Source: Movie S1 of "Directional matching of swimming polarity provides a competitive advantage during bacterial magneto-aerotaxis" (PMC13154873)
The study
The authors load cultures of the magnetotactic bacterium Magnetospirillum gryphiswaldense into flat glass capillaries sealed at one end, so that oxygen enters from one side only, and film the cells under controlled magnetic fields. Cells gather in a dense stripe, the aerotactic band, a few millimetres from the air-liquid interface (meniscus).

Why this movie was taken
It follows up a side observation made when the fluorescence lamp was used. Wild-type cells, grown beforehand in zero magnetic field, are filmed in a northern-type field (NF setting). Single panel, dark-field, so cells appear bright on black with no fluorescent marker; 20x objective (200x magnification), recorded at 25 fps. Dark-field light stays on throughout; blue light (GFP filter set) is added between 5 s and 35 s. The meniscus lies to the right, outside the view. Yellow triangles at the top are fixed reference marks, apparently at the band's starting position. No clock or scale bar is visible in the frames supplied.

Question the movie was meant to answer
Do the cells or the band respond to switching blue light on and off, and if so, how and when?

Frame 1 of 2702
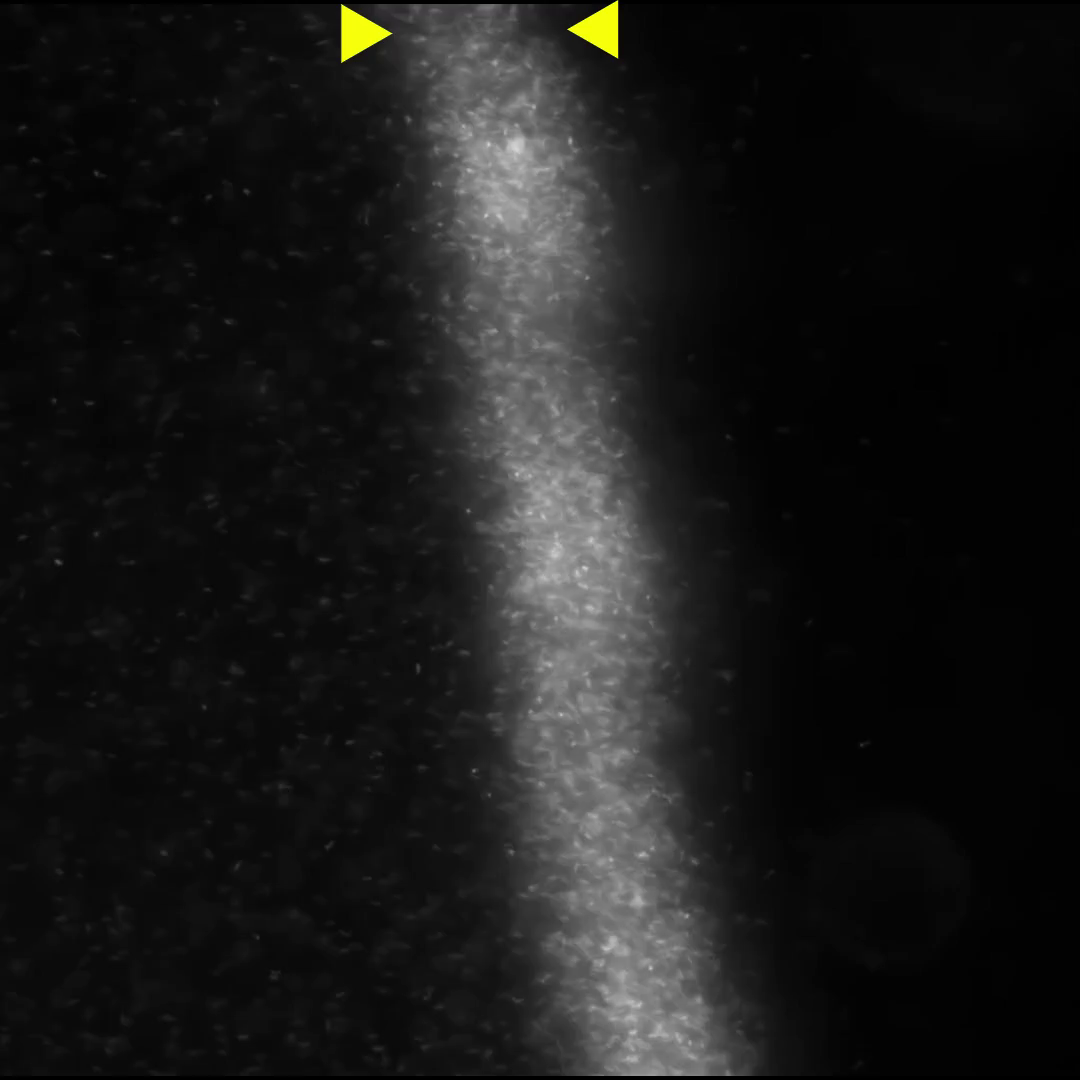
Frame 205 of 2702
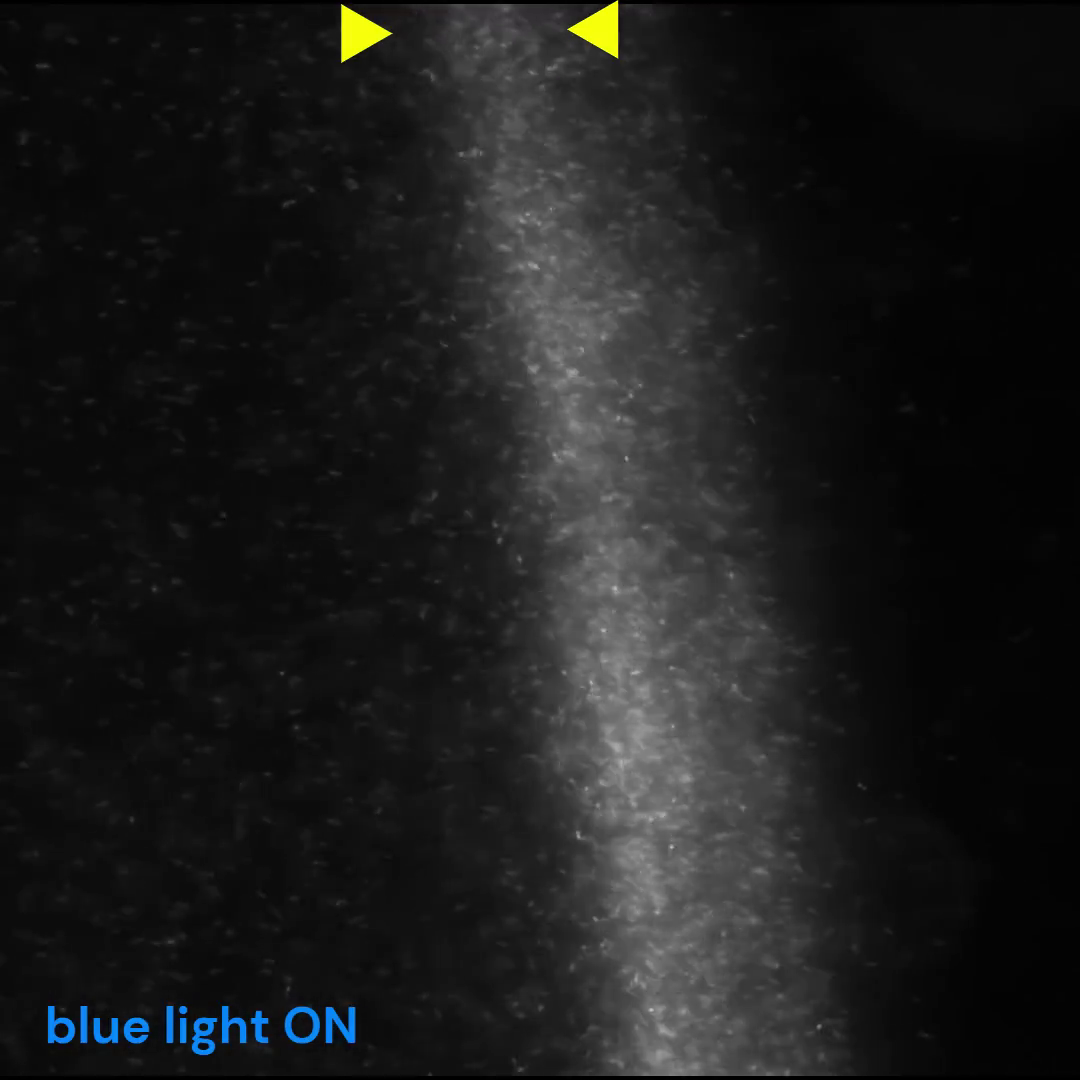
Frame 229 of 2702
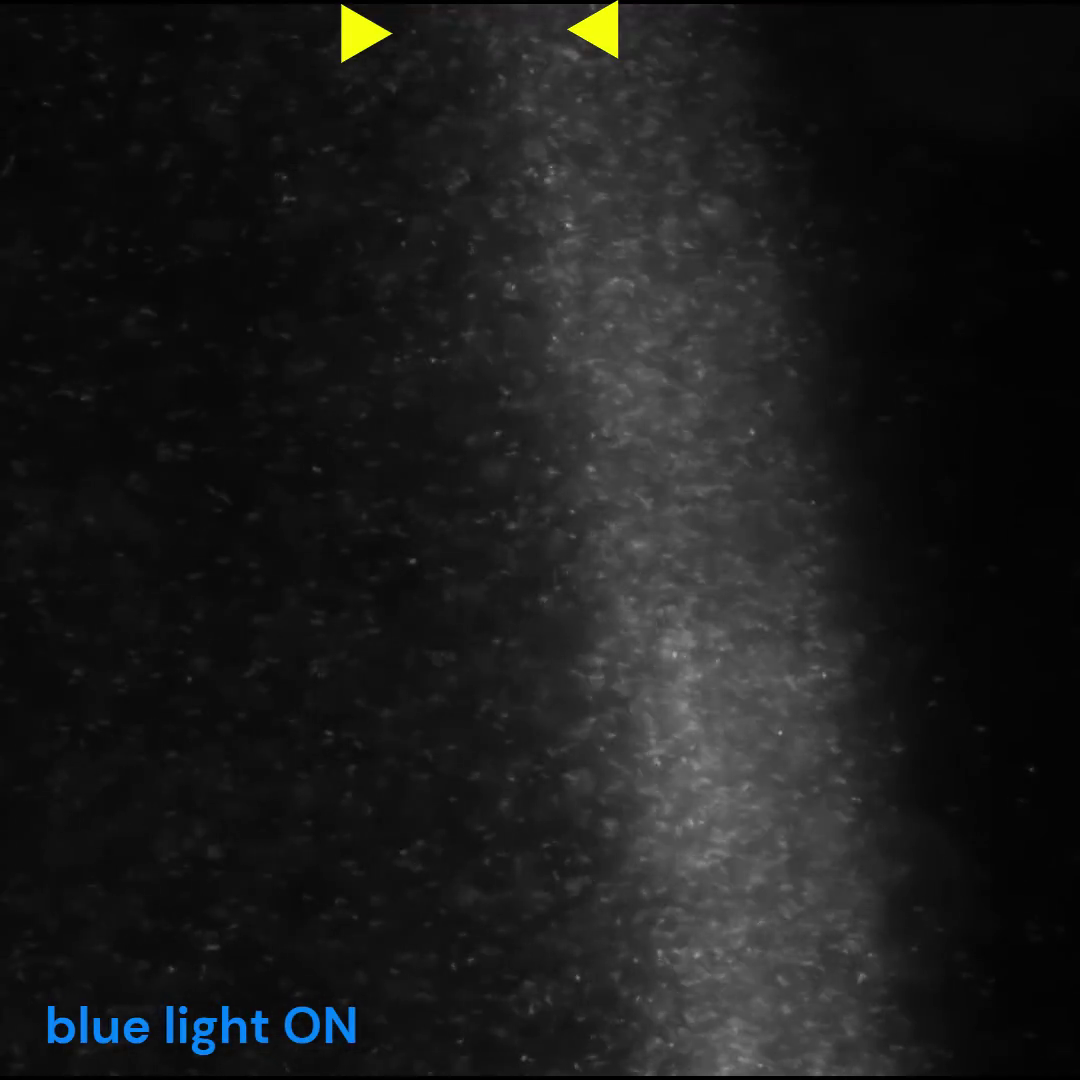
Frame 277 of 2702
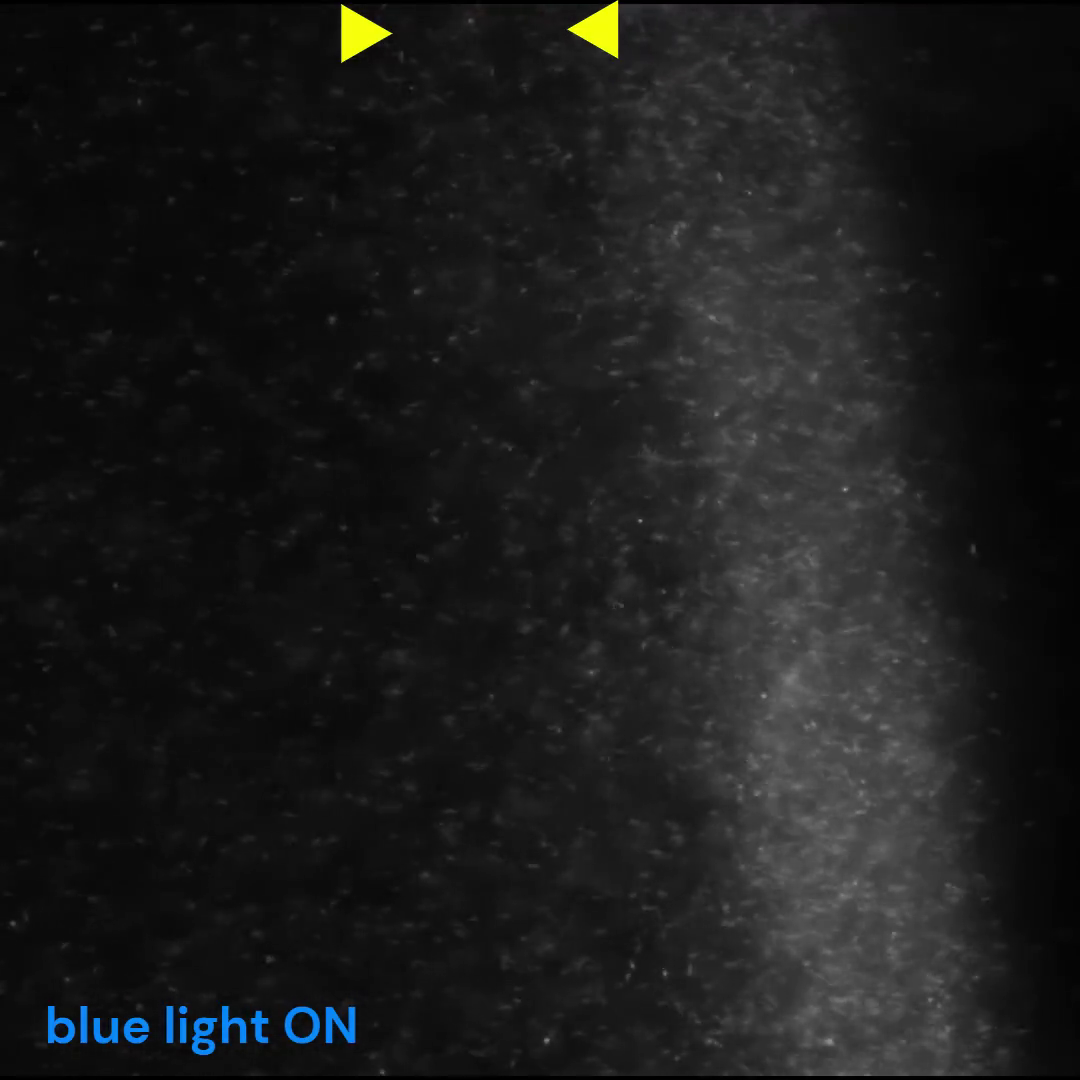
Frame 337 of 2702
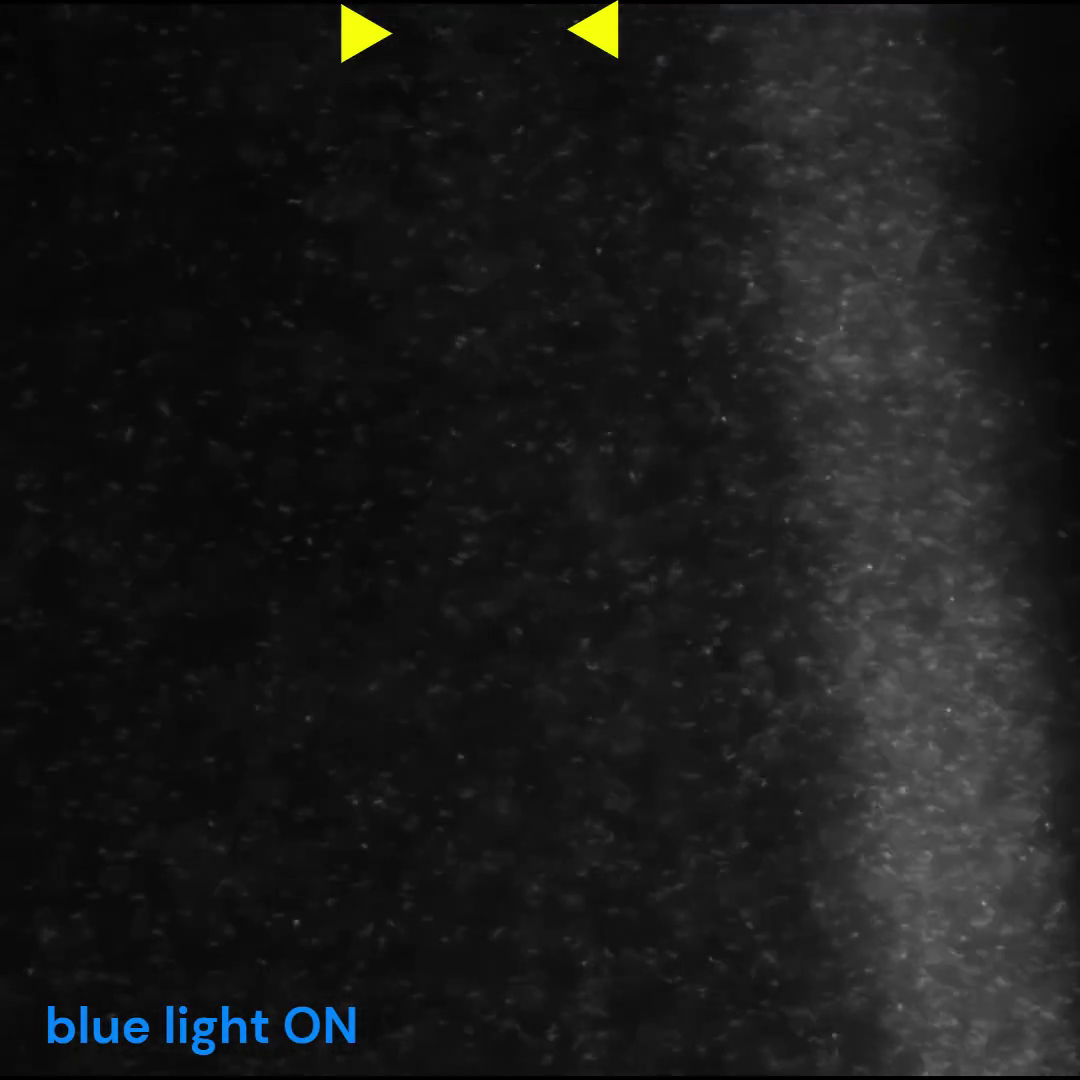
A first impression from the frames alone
Band departs in two steps: an oxygen-side sheet leaves first and the rear follows about one band-crossing time later. Seen: in frame 205 a dim sheet has spread toward the meniscus while a bright ridge still sits near the old position. By frames 229 to 277 the ridge has thinned and the rear edge is moving too. The oxygen-poor edge never jumps away from the meniscus. Inference: if light cancels only the turn-back at too much oxygen, cells already heading up-gradient run on at once. Cells heading down-gradient first reach the intact low-oxygen limit, reverse there, and then follow. The rear lag should then be roughly band width divided by swimming speed, which is about the one to two seconds seen. This one-limit model explains the split, the widening and the later narrowing without two cell types or a shared start signal.

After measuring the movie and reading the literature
Light peels the bacterial band oxygen-side first
When blue light comes on, the air-facing side of a band of oxygen-seeking bacteria leaves first and the rear follows about half a second later in the best-resolved movie, an order seen in all three blue-light movies; why the rear follows so soon, and which way cells inside the band were heading, could not be seen.

What could not be tested comes first. The proposal is about which way cells inside the band were heading when the lamp came on. The movies do not resolve this: cross-correlation checked against shuffled frames is uninformative inside the ridge. The mechanism below is inferred.

Cells in an aerotactic band shuttle back and forth, turning where oxygen is too high or too low. The first reader proposed that blue light cancels only the high-oxygen turn, so the band leaves in two steps, the rear lagging by one band crossing.

The two steps are seen. In Movie S1 the dim oxygen-side front starts about 0.3 s after the lamp step while the rear stays still; the ridge's oxygen-facing side retreats about 28 px as the sheet leaves; peak brightness halves with the total conserved. The front leaves first in 3 of 3 blue-light movies, S1, S2 (non-magnetic mutant) and, at coarse time resolution, S4, and there is no split in the one green-light movie. S4 loses only about 18% of its peak, so the halving is not general.

The stated timing is wrong for S1. A crossing takes 1.85 s (147 px at 79 px/s, about 24 um/s); the lag is 0.54 s, or 0.50 +/- 0.11 s over eight strips of this one band. The number needs low contours; with half-height contours it is undefined.

A run-reverse model with only the upper turn removed explains S1's sheet, ridge retreat and widening much better than all cells turning at once, in 8 of 8 strips. But it predicts a 1.26 s lag. Letting the low-oxygen turning zone drift toward air improves the fit in 8 of 8 strips, at the cost of one parameter. Other results go against this: S2's later lag (2.3-2.4 s) is near the strict prediction (1.9-2.0 s), its fits are poor, some of its cells stay behind, and S1's net speed levels off below every full-removal model. A spread of cell responsiveness is not excluded.

The source paper reports the shift but its Fig. 7 skips 5-10 s. The nearest known paper, PMC4077765, already has the two-limit, left/right-swimmer model for this species; PMC12442639 gives the steady-state analogue. What is left as new is the order and timing of the two edges after a light step: an unreported transient of a known mechanism, from one resolved wild-type movie.

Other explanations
1. Strict one-limit model, lag set by a full crossing. For: gets S1's split and widening with two parameters; its predicted lag is near S2's at 50-80 px. Against: S1 lag 0.54 s versus 1.26 s predicted; worse than the drifting limit in 8 of 8 S1 strips. About 0.15.
2. All cells turn up-gradient at switch-on. Against: predicts zero lag and constant width; rms 16.1; worst of the four models in 8 of 8 strips. A wide speed spread brings rms to 8.2 but with a 0.79 s dead time, while the front has moved 10 px by 0.34 s. About 0.05.
3. Two cell types or a spread of sensitivity or response delay. For: S2 leaves a lasting residue at the old place; S1 keeps a low rear tail. Headings in the ridge were not measured, so it is not excluded. About 0.2 as main cause; likely contributor in S2.
4. Both limits shift by one fixed distance. Poor fit (rms 14.5 in S1, 22.1 in S2), though the optimiser may have missed the best solution. About 0.03.
5. Faster turning of down-gradient cells throughout the band. Rms 5.5; best in 2 of 8 strips, no gain over strict in 2 of 8. Not excluded; a form of the favoured explanation.
6. Artefact. The lamp adds about 2 grey levels uniformly, total is conserved, the fixed out-of-focus ring stays put. Excluded as cause.

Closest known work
Nearest: PMC4077765 (opened, passages), same species MSR-1: 1-D model with left- and right-swimmers that turn more when oxygen is too high going up or too low going down; speeds about 10-22 um/s. Same mechanism as used here. No light step, splitting or edge lag in the passages read. Left as new: the order and timing of the two edges after a light step.
PMC13154873 (opened, source): same movie and shift; no edge timing or mechanism.
PMC12442639 (opened, passages): loss of the aerophobic FAD receptor CetBA2 puts the band nearer the meniscus and up to twofold wider; it cites simulations in which raising the upper threshold does the same. Steady state and genetic, no light in the passages read.
PMC6525433 (opened, passages): Azospirillum two-limit model; no light step found.
PMC6532209 (opened, passages): photoreceptor genes in magnetospirilla, AMB-1 migrating to visible light; no band dynamics found.
The source's refs 5 and 24 (MC-1 moving away from the meniscus in blue light; U-turn analysis in P. magneticum, LOV protein Amb2291) are known to me only through a check.

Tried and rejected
Heading inside the ridge: cross-correlation and again with null and bootstrap gave no usable signal in S1's ridge or in S2's rear and ridge; null spread is 0.2-0.5, so the rightward shares of a check outside the front should not be relied on. Behind the S1 band the net direction is zero within error after 0.5 s (0.02+/-0.23). Half-height contours give no usable lag. S2 fits are poor (rms 6.2-8.6), none reproduces the cells left behind, and its best fit needs an onset before the light. Scaling of lag with width or speed cannot be tested: one band per condition, different strains. S4 cannot give a sub-second lag. In S2 after switch-off the front stalls within about 1 s while the rear advances until about 1.8 s: one noisy case. Parts of checks failed and were rerun corrected.

